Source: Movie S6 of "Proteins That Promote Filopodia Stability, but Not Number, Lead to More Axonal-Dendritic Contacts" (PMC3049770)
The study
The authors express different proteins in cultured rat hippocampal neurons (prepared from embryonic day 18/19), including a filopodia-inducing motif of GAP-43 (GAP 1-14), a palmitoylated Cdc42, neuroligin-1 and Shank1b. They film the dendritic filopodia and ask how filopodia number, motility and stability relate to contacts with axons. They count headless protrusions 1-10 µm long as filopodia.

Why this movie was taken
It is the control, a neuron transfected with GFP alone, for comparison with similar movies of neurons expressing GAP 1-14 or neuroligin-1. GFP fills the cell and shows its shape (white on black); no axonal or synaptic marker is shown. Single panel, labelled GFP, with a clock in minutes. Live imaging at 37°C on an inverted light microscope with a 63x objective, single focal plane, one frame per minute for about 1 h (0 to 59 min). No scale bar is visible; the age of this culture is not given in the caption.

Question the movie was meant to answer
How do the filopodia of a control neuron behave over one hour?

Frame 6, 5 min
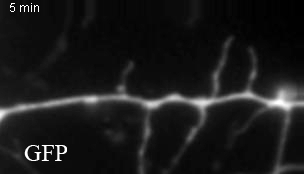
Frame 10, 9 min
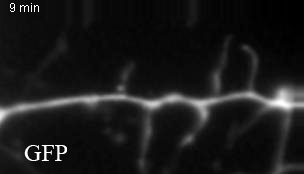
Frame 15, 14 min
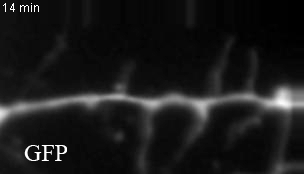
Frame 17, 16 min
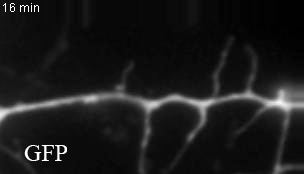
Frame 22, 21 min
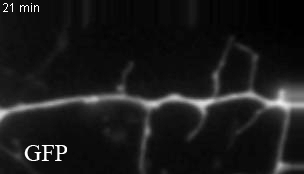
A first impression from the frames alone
The swelling seen before the collapse lies about where the surviving stub later ends. Seen: at about 8-10 min the branch carries a bright swelling while its outer part is very dim at 9 min, and the outer part refills at 10. After the outer part is lost at 17-19 min, the stub settles with its tip near that same place and keeps about that reach for forty minutes, with bulbs at its tip at 35, 40, 42 and 52 min. Inference: the swelling may have marked a pre-existing boundary, such as the end of microtubules, an adhesion or a cytoskeletal plug, that set where retraction stopped. The dimming at 9 min could have been a reversible failed collapse. The notes placed the possible boundary at the bend; the endpoint itself fits better.

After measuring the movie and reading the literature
Nerve-cell branch retracts to its pre-existing swelling
In one nerve-cell branch, a thin outer part was lost within about two minutes and the remaining stub ended, for the next forty minutes, at a swelling that had been there since the first frame; the other retractions examined did not follow this as a rule.

The claim kept is narrow: in one branch (1 of 1 collapse, one movie) the stub ended where a swelling already stood. The test for a wider rule came out mostly against it. A second S6 branch shortened in three steps and only one ended near an earlier local maximum; a third kept its bead in 48 of 48 sharp frames and did not retract. The cause cannot be tested, since only GFP was imaged.

What is seen is solid. With the shaft steady to 0.6 pixel, the swelling lies 35.4 +/- 2.5 pixels from the base in 14 sharp frames before the loss, its outer edge at 40.3. The stub tip afterwards lies at 36.8 +/- 1.5 pixels in 34 sharp frames. The late bulbs at 35, 40, 42 and 52 min sit at 32-36.

The measurement changes the first reader's timing. The swelling is no warning that arises at 8-10 min: the average of the first four frames already has a bead at 36 and the branch's steepest fall in brightness at 39. A border between a brighter inner and a dimmer outer part existed at least 18 minutes before the outer part went.

The outer part behaved as something separate. Relative to the bead it fell from about 0.5 to 0.15 in frames 8-10, recovered, and vanished between frames 18 and 20, the far side first. In frames 8-9 the inner branch and a neighbour kept their brightness, so the dip is not focus. Calling it a failed collapse is inference.

I read this as a stable segment with a bulbous end and a thin filopodium extending from it, withdrawn to its origin (about 70%). Movie S1 lends limited support: in 3 of 3 excursions a filopodium returned to the same resting length. But in its 11 extended frames a local maximum lay at the resting tip in one and the steepest step in four. So a fixed resting length may be common while a swelling that marks it is not. Coincidence stays at about 20%. The other four movies were viewed as stills and not measured.

The paper does not report the event; it uses S6 for mean motility, and Figures 2, 3 and S1 do not show it. It cites zebrafish dendrites whose retraction halts at PSD-95 puncta. The nearest paper I opened, PMC5869020, shows fly axon filopodia retracting only to the last stable Neuroligin punctum. What is left as new is a single unmarked example: an ordinary case of a known kind, of modest interest.

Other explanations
Causes of the junction, within the explanation above (none can be tested with GFP alone):
1. Contact or synapse with an unlabelled axon, or substrate adhesion. For: published with labelled puncta elsewhere. Against: nothing visible crosses the spot. About 40%.
2. End of microtubules or other cytoskeletal change. For: brightness step. Against: no marker. About 35%.
3. The swelling itself acts as a plug. Against: S1 frame 39 has its bright part near the base (fall at 128), yet the filopodium returns to 154. About 10%.

Alternatives to it:
4. Coincidence between a standing bead and the endpoint. For: the rule fails in most other cases counted; a 3-px match in 75 px has a rough chance of 8% (my estimate), before allowing for the finding having been picked out. Against: the step here is the steepest fall on the branch. About 20%.
5. Outer part left the focal plane instead of retracting. Against: about zero signal in sharp and defocused frames for 40 min; loss from the far side. About 5%.
6. Traveling membrane or cytoplasm packet caught at the spot. Against: present in nearly all 14 sharp pre-loss frames. About 5%.

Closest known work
PMC5869020 (opened, passages read), the nearest: in Drosophila motor axons filopodia "retract only to the point of the last stable Nlg1::GFP punctum", and Liprin-alpha puncta mark limits of retraction. Same: a local mark present before retraction coincides with the endpoint. Differs: axon not dendrite, molecular puncta not a GFP-fill swelling, many filopodia not one.
Zebrafish tectal dendrites, refs 36 and 57 as described in PMC3049770 (that passage read; originals not opened): distal part retracts and stops at a PSD-95 punctum. Same compartment and outcome; differs in having a marker.
PMC3788765 (opened, passages read): hippocampal dendritic filopodia protrude, touch and retract; no endpoint rule in the passages read.
PMC6168249 (search abstract only): actin blobs stall where dendrite branches will form; outgrowth, not retraction.
Left as new: one example in which plain GFP fill showed the endpoint 18 min ahead.

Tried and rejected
Stage drift and focus as the cause: rejected. Swelling as a brief 8-10 min event: rejected, present from frame 1. General rule that swellings predict endpoints: tested in the S6 right and left branches and in S1, not supported. An earlier draft counted S1 as a related repeat of the step; with the arrowhead masked only 4 of 11 extended frames have their step there, so it now counts only for resting length. Physical scale: no scale bar, so distances stay in px. S1 frames 27/28 and 39/40 are identical in the green region compared and were counted once. The unmasked 'steepest fall' column of a check is arrowhead residue and was discarded.

